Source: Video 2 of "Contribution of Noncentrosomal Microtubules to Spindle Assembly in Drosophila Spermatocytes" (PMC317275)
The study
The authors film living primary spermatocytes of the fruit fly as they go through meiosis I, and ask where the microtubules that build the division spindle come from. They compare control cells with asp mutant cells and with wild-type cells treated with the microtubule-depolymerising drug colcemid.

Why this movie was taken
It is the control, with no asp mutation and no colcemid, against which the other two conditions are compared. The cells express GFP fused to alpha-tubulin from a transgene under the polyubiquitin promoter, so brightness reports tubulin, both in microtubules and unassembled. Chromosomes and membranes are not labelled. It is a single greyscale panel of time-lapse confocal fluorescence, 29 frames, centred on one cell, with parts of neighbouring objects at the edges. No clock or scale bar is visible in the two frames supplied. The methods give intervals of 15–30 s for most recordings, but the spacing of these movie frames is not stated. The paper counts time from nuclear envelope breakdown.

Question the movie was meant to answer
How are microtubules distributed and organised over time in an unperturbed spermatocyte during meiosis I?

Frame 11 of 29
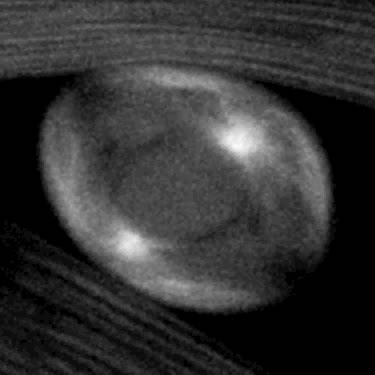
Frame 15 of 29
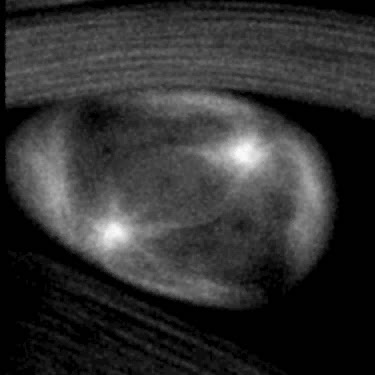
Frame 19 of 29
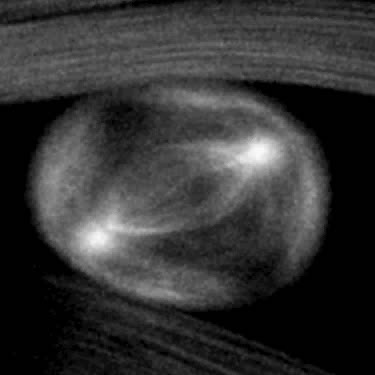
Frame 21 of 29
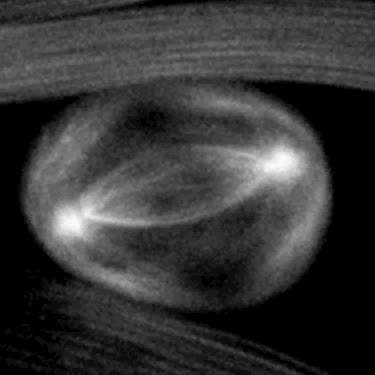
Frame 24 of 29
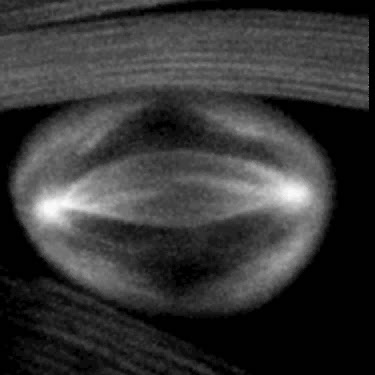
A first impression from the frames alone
The brightest early spindle bundle is offset from the aster centre and does not simply fade away from it. Seen: in frames 18-20 the strong bundle along one side of the spindle misses the centre of the initially fainter aster. It stays bright for a stretch inside the spindle, and by frame 21 several bundles share an apex just inside the aster. Known: a simple radial aster is densest at the centrosome and thins outward. Inference: part of this bundle may have formed away from the centrosome (at the envelope or near chromosomes), or been released from it, and then been gathered to the pole by minus-end motors or crosslinkers such as Asp. A bundle rising through the focal plane could look the same. This matters because it is a possible non-centrosomal contribution inside a control cell.

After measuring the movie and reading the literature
Second bright focus beside one centrosome
In one normal fly spermatocyte, at one of its two poles, the fibres of the forming spindle meet for seven movie frames at a separate bright point just beside the centre of the centrosome's star of fibres; what makes that point is not known.

What cannot be tested comes first: this movie labels only tubulin, so microtubule polarity, minus ends, centrioles and Asp are unseen. The cause of the feature below is therefore inference.

In this control spermatocyte the left spindle pole has two brightness peaks. A second peak appears in frame 18 on the spindle side of the aster, 12-17 pixels from its centre, and lasts through frame 24, seven of seven frames. The side bundle and its neighbours converge on it. Dips between the peaks reach about 15 grey levels, against profile errors of one or two. The far side of both asters gives none, nor does the left aster in frames 10-17. The count is one of two poles in one measurable cell; the right pole has one strong event, in frame 29. The first reader's offset bundle is real. Beyond the second peak, however, it fades outward almost steadily.

Several results narrow the claim. The detector also fires on the diffuse asters of frames 1-6. The second peak lies at or within the aster's half-brightness radius of 15-18 pixels. The two peaks approach over frames 18-24, but a peak is again 17 pixels away in frame 26, so permanent merging is not shown.

The likeliest reading is an apex where spindle bundles are gathered beside the centrosome. This fits the known place and proposed role of Asp, between spindle and centrosome, and the focused half-spindles seen during regrowth in this cell type. It need not mean that the microtubules formed elsewhere. Frame 18 falls, by visual match to Fig. 2, in the window of non-centrosomal nucleation known from asp and colcemid cells, but in frame 16 a ray on that side already aims at the aster centre. The main rival is the second centriole of the pair, whose spacing in Video 1 is similar. Spindle-free asp asters show a comparable dip in only 2 of 62 aster-frames, which weakens that rival without excluding it. Crossing bundles in projection remain possible.

Video 5, the other control opened, is clipped and cannot be measured. The source already prints related views: the offset apex in Fig. 2 at 14 minutes, and a control spindle standing apart from both asters in Fig. 6D. Fig. 7 draws a non-centrosomal spindle inside the asters as a hypothesis. What is left as new is a short time course at one pole.

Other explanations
1. Second centriole of the pair as its own organiser (about 25%). For: in Video 1 the pair is about 20-25 px long with lobes 9-11 px apart in the clearest frame (nucleus about 123 x 110 px), close to the 12-17 px here (nucleus about 141 x 96 px); the returning peak at f26 also suits a lasting object. Against: single peak in f10-17, bundles converge on the second peak, and spindle-free asp asters rarely show one (2 of 62). Rotation of the pair into view is not excluded.
2. Bundles crossing in projection or passing through focus (about 20%). For: 4-8 sections per time point at different depths, the cell turns and is recentred. Against: 7 consecutive frames on the same side (-12 to -22 degrees).
3. Noise, compression or saturation (under 5%). Against: dips are many times the profile error and absent on the far side. Caution: the detector fires on diffuse early asters.
The first reader's non-centrosomal bundle is a possible source for the apex, not a separate rival; evidence against it is the f16 ray.

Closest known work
Nearest: PMC317275 (source, opened): Figs 2 and 6D show the arrangement and Fig. 7 proposes the model. What is left as new is only the time course at one pole: onset at f18, 7 frames, distance and dip.
PMC4042853 (opened, passages), Savoian & Glover 2014: same cell type; k-fibres from polar regions in wild type; V-shaped kinetochore half-spindles with focused minus ends that coalesce in regrowth. Differs: no transient second focus beside a centrosome in the passages read.
PMC10047693 (opened, passages), Asp/ASPM review: the likely mechanism; centrosome detachment described in mutants, including male meiotic cells.
PMC314476 (opened): synopsis of the source.
PMC8870657 (opened, passages): review, repeats the source and Augmin work.

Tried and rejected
Permanent merging of the two foci: rejected, as the trend vanishes with f26 included. Dip detection as sufficient evidence: rejected, as it fires in f1-6 on diffuse asters. Line extrapolation alone: not decisive. Video 5 as a quantitative repeat: clipped. A plateau along the bundle beyond the second peak: not found. A check printed nothing; a check lost its frame 1-13 scan, completed; a check stopped before the second colcemid aster. Literature searches did not return the primary pole-focusing papers in cultured fly cells.

